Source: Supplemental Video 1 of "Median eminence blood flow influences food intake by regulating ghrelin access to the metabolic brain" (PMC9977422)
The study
The authors use light to activate NG2-positive mural cells (pericytes and smooth muscle cells lining vessels) in the median eminence, a region at the base of the mouse brain, and test what this does to local blood flow, ghrelin entry and feeding.

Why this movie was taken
It compares blood flow in two terminally anaesthetised mice, with the ventral side of the brain exposed through the palate. Left panel: control mouse without the light-gated channel working in NG2 cells. Right panel: NG2-ChR2-tdTomato mouse, whose NG2-positive cells carry the blue-light-sensitive cation channel ChR2. Greyscale is fluorescent dextran (D2, 150 kDa) injected i.v. to label blood plasma; red blood cells show as dark shadows. Single focal plane, epifluorescence. Laser flashes (473 nm, 50 ms, 1 Hz) start at 6 s. The printed number appears to be seconds (0 to 40; stated total 41 s). Acquired at 100 frames/s, but this file holds fewer frames. Image size is given as 442 × 192 µm, probably per panel.

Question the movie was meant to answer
Does blood flow in the median eminence vessels differ before and during light stimulation, in each mouse?

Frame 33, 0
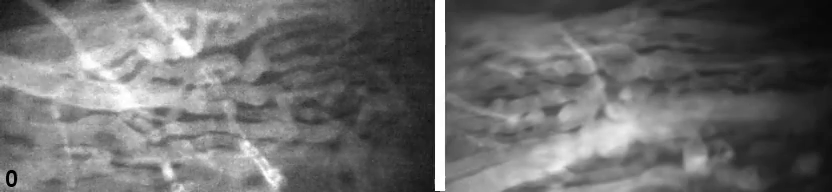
The median eminence carries a dense bed of capillaries, and both mice here show it filled with plasma dextran: narrow, tortuous, interlaced vessels alongside a much broader trunk and a few thin, straight branches. From other work, these capillaries are fenestrated and form the first plexus of the hypophyseal portal system. Arterial blood enters them, collects hypothalamic releasing hormones and drains toward the pituitary, while circulating signals such as ghrelin can leave the blood to reach nearby neurons.

NG2-positive mural cells wrap these vessels and can set their calibre. In the ChR2 mouse, blue light should let cations into these cells and depolarise them, probably raising calcium and driving contraction. Because resistance rises steeply as a lumen narrows, a small constriction could slow or stop red cells. The control tests whether light or heating alone does this.

The laser has not started, so this is the resting state. Vessels in both animals are perfused with labelled plasma, and some dark patches are probably red cells, though others may be unlabelled tissue. One frame cannot show flow speed, and the mural cells themselves are not visible. The two fields differ in anatomy and focus, so each mouse is best compared with its own baseline.

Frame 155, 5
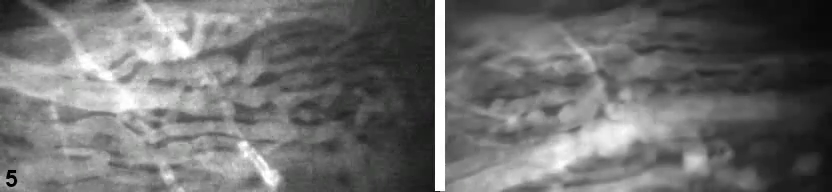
Both capillary beds carry fast, steady blood before the laser starts, with no constriction or dilation in either mouse. Lumen widths and branching stay the same through these 5 s. Inside the vessels, however, the fine pattern of plasma and red cells is almost completely replaced between moments less than 0.1 s apart, so the cells move too fast to be followed one by one. In the ChR2 mouse's rounded loop and the row of capillaries beside the trunk, the weak resemblance that remains fits roughly 100–180 µm/s, running away from the branch junction. This is near the limit of what can be tracked and is only an estimate. The control's pattern gives no reliable speed at all; it is probably at least as fast, although noise contributes to its flicker.

The larger elongated dark patches between capillaries keep their shape and place. Red cells carried by flow would move on, so these patches are most likely unlabelled tissue between the loops, which sharpens the earlier note.

Mural tone is therefore probably stable, giving each animal its own baseline. The test of flow will be whether the pattern starts to persist and drift slowly once the flashes begin.

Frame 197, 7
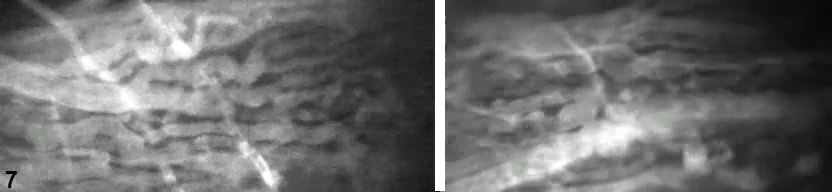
Blood in the ChR2 mouse's capillaries begins to slow within about a second of the first flash. Two 50 ms flashes have been given by the end of this interval. In the row of capillaries beside the trunk, a dark gap, probably a group of red cells, can now be followed as it moves away from the branch junction at roughly 50–85 µm/s, where before the light the pattern was replaced too quickly to follow well. Fine patterns also begin to outlast a single moment in the loop and in the capillaries beyond the thin vessel. The broad trunk still changes too fast to track. The control's pattern is replaced as quickly as before.

No lumen narrows visibly, but none need do so. In the cortex of aged mice, ChR2 activation of pericytes narrowed capillaries by only about 8% yet cut red-cell speed by about 42%, with a rapid phase in the first few seconds (PMC7201096). A change that small would be about one pixel or less in vessels of this size. The ChR2 mural cells are therefore probably depolarising and already raising resistance, here or in feeding arterioles, though calcium and voltage are not imaged.

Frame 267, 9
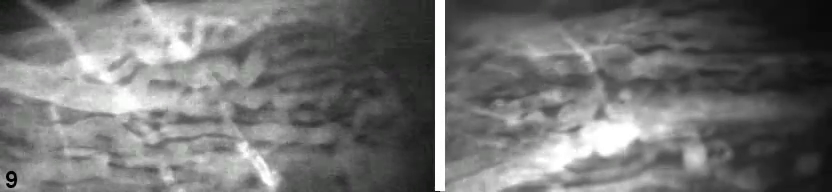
Blood in the ChR2 mouse's capillaries comes almost to a standstill within about two seconds of the first flash. In the row of capillaries beside the trunk, plasma and red-cell patterns that were replaced in less than 0.1 s now hold their place from about 7 to 8.9 s, and even drift slightly back toward the junction. From about 9 s they move away from it again, at only about 25 µm/s. The rounded loop still carries blood away from the segment above, at roughly 12–40 µm/s. The driving pressure across these capillaries has evidently fallen close to zero, probably because mural cells have constricted feeding vessels or the capillaries themselves.

The trunk becomes richer in plasma near 9 s, most strongly at the branch junction. Red cells exclude dextran, so fewer of them in the light path lets the plasma shine through, which fits poor red-cell delivery. A capillary stretch beside the thin vessel loses plasma signal at about the same time. The trunk keeps its width and its pattern still changes quickly, so the standstill belongs to the capillaries.

The control's pattern remains too fast to follow, so light or heating alone is an unlikely cause.

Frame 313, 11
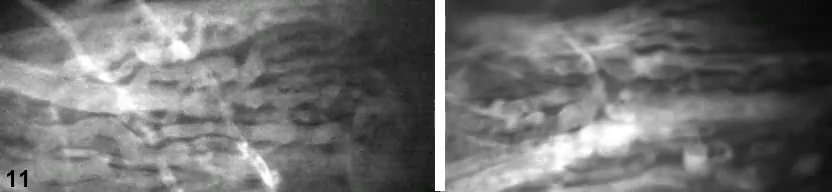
Capillary flow in the ChR2 mouse partly recovers about four to six seconds into the flashes, but stays well below its resting speed. Plasma and red-cell patches in the row beside the trunk move away from the branch junction at roughly 25–50 µm/s, and the rounded loop carries them at about 20–80 µm/s. Beyond the thin vessel, capillaries that were too fast to read before the light now show streaks travelling toward that vessel at about 40–75 µm/s. The bed is therefore perfused slowly and unevenly, rather than arrested.

Blood is also being redistributed. A fine branch of the thin vessel and the capillaries connected with it become much richer in plasma from about 10 s, the branch reaching about half as bright again as at rest by 11 s. Slow feeding flow can let plasma enter a branch while red cells pass it by, which would produce this. The intense plasma signal at the junction fades a little and breaks up, probably as red cells re-enter with the returning flow.

The trunk keeps its width, so any mural contraction is slight, out of focus or upstream. The control shows no comparable slowing or redistribution.

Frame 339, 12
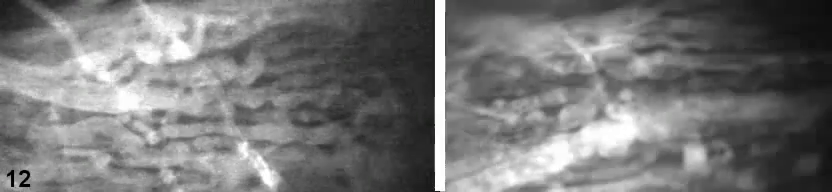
Red cells in the ChR2 mouse's capillaries slow again, enough for their shadows to be seen one by one or in small groups. In the row beside the trunk, speed falls from about 30 µm/s to only a few µm/s over this second, so the plasma signal that looked fairly smooth at 11 s breaks into small, discrete dark spots that hold their place. Fast red cells blur together within an exposure, whereas slow ones leave separate shadows. The rounded loop also slows, from roughly 60 to 25 µm/s, but keeps carrying blood.

The loops keep their width, so the resistance has probably risen by a narrowing too small to see, or elsewhere, perhaps where mural cells constrict feeding arterioles. This second near-standstill comes about 5 s after the first, so the response waxes and wanes instead of deepening steadily. The flashes come once a second, so this slower change does not simply follow each pulse.

The control's pattern is still replaced too quickly to follow, so light alone is an unlikely cause.

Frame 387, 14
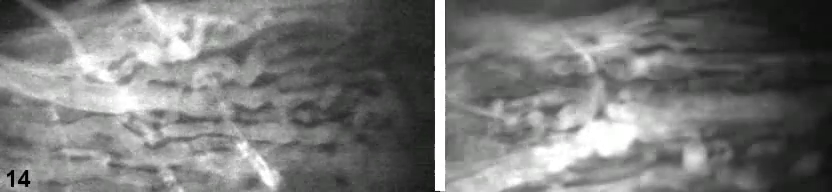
Capillary blood in the ChR2 mouse stays nearly stalled until about 14 s, then starts moving again. In the row beside the trunk, red-cell shadows and plasma gaps barely move at first, then travel away from the branch junction at roughly 20–45 µm/s. The rounded loop is slowest near 14 s, at only about 10 µm/s, and then fills with plasma advancing from the segment above. Capillaries beyond the thin vessel continue at about 25 µm/s.

The trunk's branch junction becomes intensely plasma-rich around the same time, as it did near 9–10 s. A repeat of both the stall and the plasma build-up about 5 s later makes a single passing plasma stretch unlikely. Raised resistance in feeding paths probably holds back red cells until flow resumes. A laser flash at the end of the interval brightens the whole field, so the final intensity overstates the build-up.

The trunk keeps its width, and no constricting site is visible. The fine branch of the thin vessel remains plasma-rich throughout, unlike the junction's passing swings. The control shows neither the stall nor a comparable build-up.

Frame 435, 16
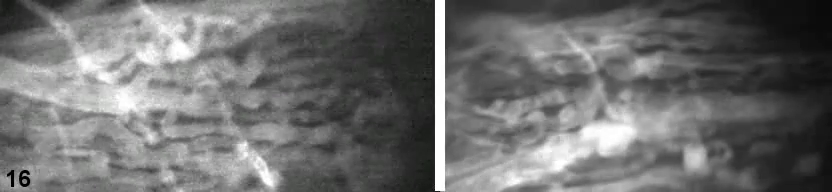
Blood keeps creeping through the ChR2 mouse's capillaries about ten seconds into the flashes, so flow there is slowed but not stopped. The row beside the trunk moves at about 50 µm/s at first and then slows to roughly 12 µm/s by the end. The rounded loop carries its plasma away from the segment above at roughly 40–55 µm/s and dims as red cells follow. Capillaries beyond the thin vessel are slower still, at about 10–20 µm/s. Neighbouring paths are thus affected unequally, as expected if mural cells raise resistance by different amounts in different feeders.

The plasma build-up at the trunk's branch junction disperses over the same interval, probably because the flow that resumed near 14 s has brought red cells back. The row slows again as this happens, so another stall may follow.

No lumen visibly narrows. A spontaneous oscillation cannot be excluded with only 6 s of baseline, but nothing like this occurred during those 6 s.

The control's vessels keep their course and approximate calibre with no comparable slowing, though slight blurring toward 16 s, probably a focus shift, limits the comparison.

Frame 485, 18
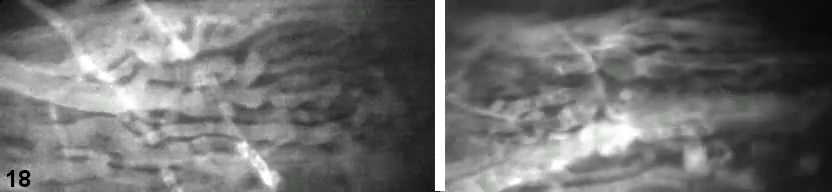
Blood in the ChR2 mouse's capillaries stalls for a third time and briefly runs backward, about 12–13 s into stimulation. In the row beside the trunk, red-cell shadows stop near 17.5 s, slide back toward the branch junction at up to about 18 µm/s just after 18.5 s, and then reverse again to move away by 19 s. A neighbouring fine branch also pauses and reverses. Reversal means that the pressure difference along these capillaries has briefly changed sign, so blood is probably being shared between paths whose resistances are changing.

The rounded loop does not reverse. A plasma parcel creeps through it away from the segment above, at only about 10–25 µm/s, slow enough to follow across the loop. The distinct dark spots beside the trunk at 18 s are therefore slow red cells, with focus at most sharpening them.

The trunk junction remains plasma-rich, and its pattern still changes too quickly to track. A brief haze near 17 s is laser light, not added plasma. No lumen clearly narrows.

The control's vessels keep their calibre, and its pattern still turns over too fast to follow.

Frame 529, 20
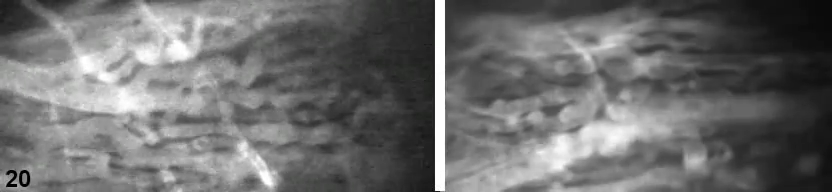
Capillary flow in the ChR2 mouse recovers strongly about 14 s into the flashes, after the stall at 18 s. Patches in the row beside the trunk move away from the branch junction at roughly 20–30 µm/s through 19 s, and by 20 s they sometimes pass faster than they can be followed reliably, perhaps near 100 µm/s. Blood in the rounded loop moves at about 50 µm/s or more, and capillaries beyond the thin vessel at about 30–60 µm/s. The dark spots at 18 s have gone because the red cells are moving again and blur together, although slight defocus may also hide cells.

The trunk's plasma-rich pocket is intense around 19 s, then fades as mottling returns. Faster flow is probably bringing red cells back to the junction. Plasma build-up and capillary stalling thus come and go together, which suggests that one change in upstream resistance produces both. No lumen clearly narrows.

In the control, plasma signal also shifts briefly in the loops beside a thin straight branch near 19 s. Some redistribution therefore occurs without ChR2, but without the slow or reversed flow seen in the ChR2 mouse.

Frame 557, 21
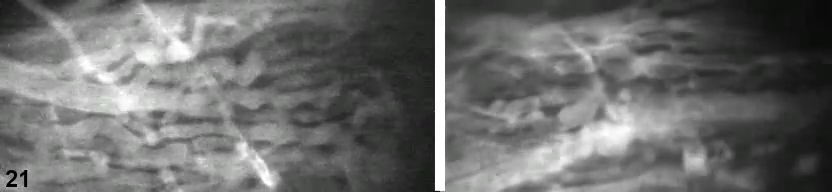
The ChR2 mouse's capillaries are in a faster phase at the start of this interval, about 15 s into the flashes, and begin to slow by its end. Patterns in the row beside the trunk pass at roughly 90 µm/s and then about 30–40 µm/s, still moving away from the branch junction. The rounded loop carries blood at about 80 µm/s and the capillaries beyond the thin vessel at about 30–50 µm/s. These are the quickest movements since the first seconds of light, but still below the resting speed.

With flow restored, red cells are mixed back into the trunk: the junction's plasma signal has returned close to its resting level. A patch that flares in the trunk at the opening of the interval coincides with a laser flash, so its apparent spread along the vessel says little about the direction of flow.

The trunk and the rounded loop keep their widths, so these swings reflect changing red-cell content and speed, not visible local narrowing.

The control's vessels also hold their calibre, and its thin branches continue to fluctuate. Its sharper capillary edges at 21 s probably reflect focus.

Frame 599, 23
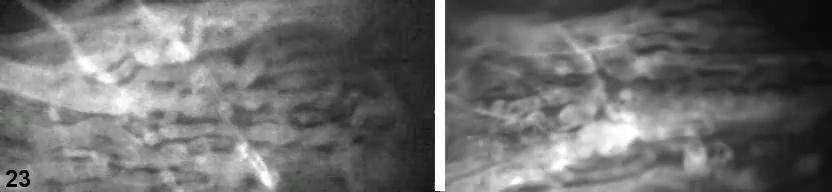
Capillary blood in the ChR2 mouse stops for a fourth time, about 17 s into the flashes. In the row beside the trunk, speed falls to within about 5 µm/s of zero from 22.5 s, and individual dark and bright spots hold their positions to the end of the interval. The neighbouring fine branch stops with it. The small spots are red cells that have come to rest, or nearly so, with plasma gaps between them. The rounded loop slows too, from about 35 to 10 µm/s, while capillaries beyond the thin vessel continue at roughly 15–30 µm/s. The stall is therefore local to some paths and not a halt of the whole bed.

The trunk's branch junction begins to gather plasma again, becoming smoother and brighter by 23 s. Stalled capillaries and a plasma-rich trunk therefore return together, about 5 s after the previous episode.

No lumen clearly narrows, leaving mural constriction upstream or too small to see.

The control's vessels keep their calibre without a comparable build-up, though its blurring by 23 s limits comparison of red-cell texture.

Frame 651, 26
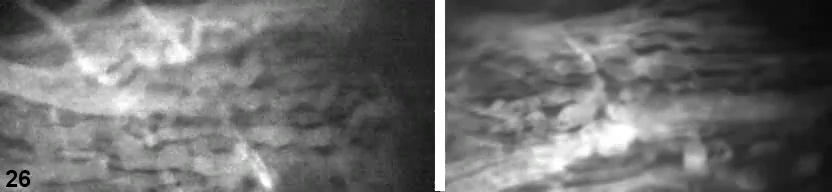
The standstill in the ChR2 mouse's capillary row lasts until about 25 s and then gives way, some 19 s into the flashes. Red-cell shadows beside the trunk hold their places for about 2.5 s in all, counting from 22.5 s. They then move off away from the branch junction at roughly 45–75 µm/s. Such a release suggests that resistance upstream has eased, or that pressure has risen enough to push the cells on.

The rounded loop, which slowed to about 15 µm/s during the stall, is swept by plasma arriving from the segment above and looks bright and smooth by 26 s. Its first inflow after slow flow is therefore plasma-rich, perhaps because red cells had been held back where the streams divide.

The trunk junction stays plasma-rich and the signal extends into the adjoining stretch near 24–25 s, although a laser flash around 25 s inflates the peak. Neither loop nor trunk clearly narrows.

The control's vessels keep their calibre, with smaller plasma shifts and renewed blurring by 26 s.

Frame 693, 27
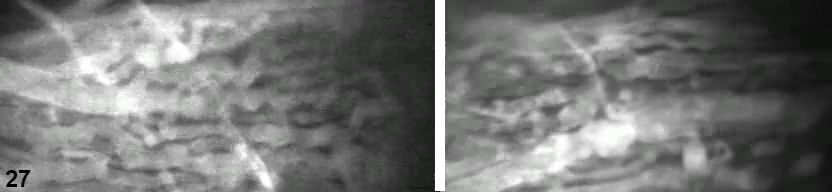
Capillary flow in the ChR2 mouse slows once more after its brief recovery, about 21 s into the flashes. The row beside the trunk moves at roughly 30 µm/s through 26–27 s and comes to rest by about 27.5 s. Over the same time the rounded loop, full of plasma at 26 s, loses dextran signal while keeping its outline. Red cells are probably following the plasma into a lumen of unchanged width, at about 50 µm/s falling to about 25.

At the trunk junction the plasma signal falls back almost to its resting level by 27 s, so red cells have re-entered there too. A whole-field brightening at the end of the interval is a laser flash and should not be read as returning plasma. Plasma-poor trunk and moving capillaries thus go together again, with the next stall just beginning.

No lumen visibly narrows, so upstream mural contraction remains the likeliest cause but unseen.

The control's vessels keep their calibre, and their sharper edges by 27 s probably reflect returning focus.

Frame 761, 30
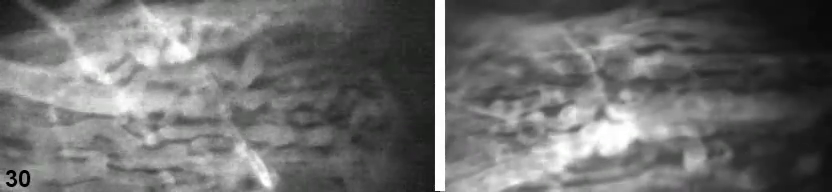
Blood in the ChR2 mouse's capillary row runs backward for about 2 s, the clearest reversal so far, some 22–24 s into the flashes. From about 28 to 30 s, red-cell groups and plasma gaps beside the trunk slide back toward the branch junction at roughly 10–15 µm/s, covering about 20 µm. They then creep outward again at under 10 µm/s. The adjoining fine branch reverses in step. Flow this slow and easily reversed shows that pressure is nearly equal at the two ends of these capillaries, as expected when constriction upstream has cut off most of their supply.

The rounded loop keeps its direction. A plasma parcel enters from the side nearest the segment above, moves along at about 15–25 µm/s and is concentrated at the far end by 30 s.

The trunk junction refills with plasma, becoming intense and continuous with the adjoining stretch near 29–30 s. This is the fifth stall, arriving about 5 s after the last, so a slow rhythm is established.

Neither lumen clearly narrows. The control's vessels keep their calibre and rapid pattern, without a comparable plasma-rich stretch.

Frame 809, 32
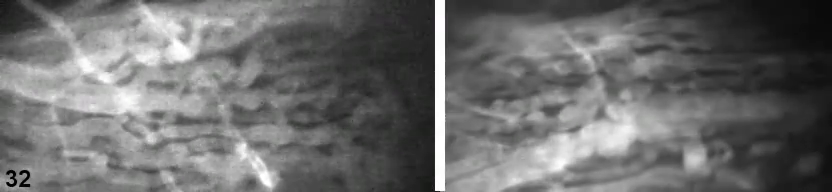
Capillary flow in the ChR2 mouse speeds up markedly about 25–26 s into the flashes, even though the flashes continue. Beyond the thin vessel, patterns that had been moving at about 30 µm/s now travel at roughly 90–150 µm/s toward that vessel. In the row beside the trunk and in the rounded loop, patches that were easy to follow at 30 s change too quickly to track well, moving away from the junction at an uncertain 20–90 µm/s. The even grey of the loop at 32 s is therefore faster, well-mixed blood, not slower exchange.

The trunk's plasma pocket clears at the same time. Its dextran signal stays high until about 31 s and falls to its resting level by 32 s, while the outline is kept, so returning red cells are the likely cause. Bleaching of trapped plasma would not reverse, and the thin vessel does not fade similarly.

Mural constriction is probably easing for a while, either because the cells relax between bursts of contraction or because pressure overcomes them. The control's vessels keep their calibre and quick pattern.

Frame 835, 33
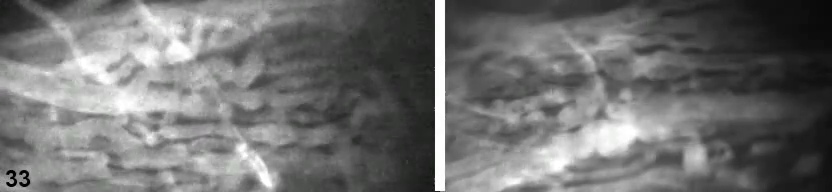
Capillary flow in the ChR2 mouse slows again about 27 s into the flashes, ending the brief faster phase. Within about a second, the row beside the trunk drops from too fast to follow well to roughly 15 µm/s, the rounded loop from about 65 to 30 µm/s, and the capillaries beyond the thin vessel from about 95 to 30 µm/s. All three slow together, which points to a shared upstream cause and not separate local blockages.

Plasma starts to gather at the trunk junction as flow falls. Its signal is near the resting level at first and strengthens toward the end, while the thin vessel above dims, so a general rise in illumination cannot explain it. The trunk and loops keep their outlines, leaving any mural contraction unseen or upstream.

The control offers a useful comparison: where a thin straight branch meets its broad trunk, a plasma-bright patch repeatedly changes shape but stays in place, with vessel widths unchanged and the surrounding pattern still fast. A bright patch fixed at a junction is therefore not, by itself, evidence of stalled blood; the slow drift of red cells is.

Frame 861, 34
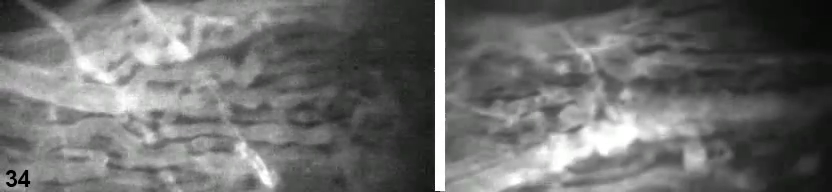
Capillary blood in the ChR2 mouse comes to another near-standstill about 28 s into the flashes. In the row beside the trunk, red-cell shadows drift outward at less than 10 µm/s and then hardly move. In the rounded loop, a plasma parcel appears on the side nearest the segment above and advances at only about 25 µm/s, slowing to about 15. The loop keeps its width.

The trunk junction grows more plasma-rich over the same second, and the signal extends into the adjoining stretch. Part of the broad, intense stretch seen just before the end is a laser flash lighting the whole field, but the build-up at the junction outlasts the flash. Stalled capillaries again coincide with a plasma-rich trunk, about 5–6 s after the previous stall, so red cells are probably being held back upstream.

The trunk's own pattern still changes quickly, so this vessel is not arrested. No lumen visibly narrows. The control's vessels keep their calibre, with smaller plasma shifts and no slowing that can be followed.

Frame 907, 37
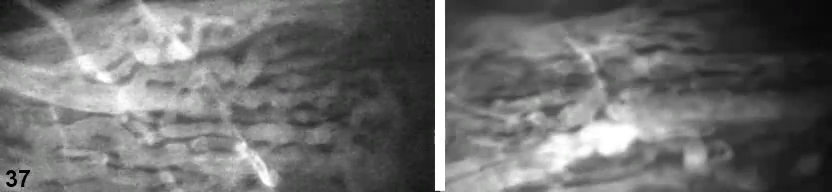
The ChR2 mouse's capillaries go from near-standstill to renewed flow about 29–31 s into the flashes. In the row beside the trunk, red-cell shadows hold still until about 36 s, and then move away from the branch junction at roughly 30 µm/s, quickening to more than 50. The rounded loop carries one plasma parcel from its edge nearest the segment above to its far end. The parcel can be followed continuously, moving at about 15 µm/s during the stall and up to about 40 µm/s as flow returns, so it takes about 2 s to cross a loop only some 40 µm long. The same loop was swept too quickly to follow well before the light.

The trunk's long plasma-rich stretch breaks into patches, and by 37 s its junction signal is falling as red cells return with the flow. Uneven delivery through constricted upstream vessels remains the best explanation, since neither loop nor trunk clearly narrows.

The control's vessels keep their calibre, with only small changes in thin-branch beading.

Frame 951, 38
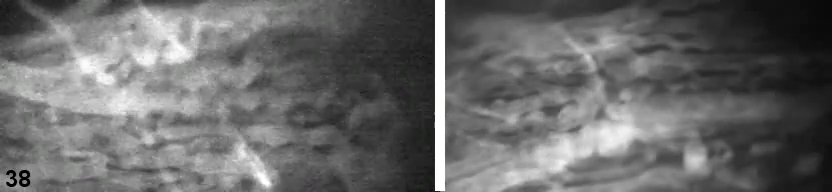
Capillary flow in the ChR2 mouse is in another fast phase about 31–33 s into the flashes. The row beside the trunk carries blood away from the branch junction at roughly 80–110 µm/s, so its spots blur together. The rounded loop, slow enough to follow at 36 s, is now a nearly even grey whose fine pattern matches poorly from one moment to the next. Its even look therefore reflects faster, well-mixed blood and not stasis. Speeds come closer to those before the light than at most other times.

The trunk junction clears over the same interval: its plasma signal falls from near saturation to its resting level or slightly below, and faint mottling returns. Red cells are being delivered again. As at 32 s, clearing of the trunk and faster capillary flow coincide, which argues against lasting arrest and for a resistance that rises and falls.

Loop and trunk keep their widths, leaving any mural contraction unseen or upstream.

The control's vessels keep their course and approximate calibre. Blurring by 38 s, probably a focus shift, hides the beading in its thin branches and limits the comparison of flow.

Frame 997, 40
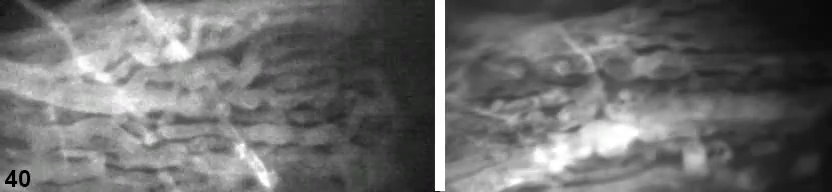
Capillary flow in the ChR2 mouse falls off again by the end of the movie, about 34 s into the flashes. The row beside the trunk slows from about 80 to roughly 10 µm/s by 40 s, and its blur breaks once more into separate dark and bright spots, which are slow red cells. The rounded loop slows to about 25 µm/s, and plasma gathers at the trunk junction as before. Capillaries beyond the thin vessel are less affected, at about 70–100 µm/s.

The control's thin branches and capillary walls sharpen abruptly after 39 s with vessel courses and calibre unchanged, so focus returned and flow did not visibly change.

Across the movie, light slows capillary blood in the ChR2 mouse from about 1 s after the first flash, with repeated near-standstills and brief reversals about every 5 s. The fine branch of the thin vessel stays plasma-rich from 10 s to the end. No control vessel shows this. Mural contraction that narrows vessels too little to see here, or out of the focal plane, is the probable cause; it is not itself seen, and the broad trunk never clearly stops.

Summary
The median eminence's capillary plexus collects hypothalamic hormones and, from other work, drains toward the pituitary. NG2-positive mural cells on its vessels or feeding arterioles could control its blood supply: light opens ChR2, depolarises them and probably drives contraction.

From 0 to 6 s both beds carried blood so fast that the red-cell pattern was replaced in less than 0.1 s; in the ChR2 mouse's capillaries this fits roughly 100–180 µm/s. Within about a second of the first flash, red cells there became slow enough to follow. In the row beside the trunk they then nearly stopped, or briefly ran backward, near 7–9, 13, 18, 23–25, 28–30 and 34–36 s, and slowed again at 40 s. Between stalls they moved at roughly 20–110 µm/s. Plasma-rich blood gathered at the trunk's branch junction on the same 5 s rhythm, strongest near 10, 14, 19, 25, 29–30 and 35 s, and cleared near 22, 27, 32 and 38 s. From 10 s to the end, a fine branch of the thin vessel stayed plasma-rich while a neighbouring capillary stretch stayed dimmer. No lumen visibly narrowed. The control kept its calibre and fast pattern throughout, apart from drift and focus changes.

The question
The movie answers yes for these two mice: capillary flow slows during light in the ChR2 mouse and shows no such change in the control. The slowing is intermittent, with stalls of one to three seconds, and is not a lasting arrest; the broad trunk keeps flowing.

Mural contraction is the probable cause but is not seen here. In aged mouse cortex, pericyte activation narrowed capillaries by about 8% while red-cell speed fell by about 42% (PMC7201096), a narrowing that would be hard to detect in this movie. In the study's other ChR2 movie, one vessel narrows by roughly a fifth to a quarter within a few seconds of light. Limits remain: one mouse per condition, a 6 s baseline, resting speeds near the limit of tracking, and a control too fast and noisy for its speed to be measured.

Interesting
1. Flow waxes and wanes about every 5 s although the flashes come every second. Mural cells may contract and relax in waves, or pressure may build until it overcomes the constriction; slow breathing under deep anaesthesia is another possibility, though no such rhythm shows before light or in the control. Confidence is high for the pattern and low for the cause. Test with a longer baseline, recorded breathing and blood pressure, and different flash rates.

2. The capillary row reverses while the rounded loop keeps its direction. Parallel paths probably lose pressure unequally, so blood is shared between them. Confidence is high for the reversals and moderate for the explanation. Test by mapping flow direction across the plexus at full frame rate, with mural calcium imaged.

3. Dark gaps between capillaries persist to 40 s in both mice, although these vessels are known to be fenestrated. The 150 kDa dextran may be largely retained, so it would report perfusion but not the exit of small hormones such as ghrelin. Slower blood could give such hormones longer to leave the vessels, or deliver less of them. Confidence is low to moderate. Test by co-injecting a small tracer.

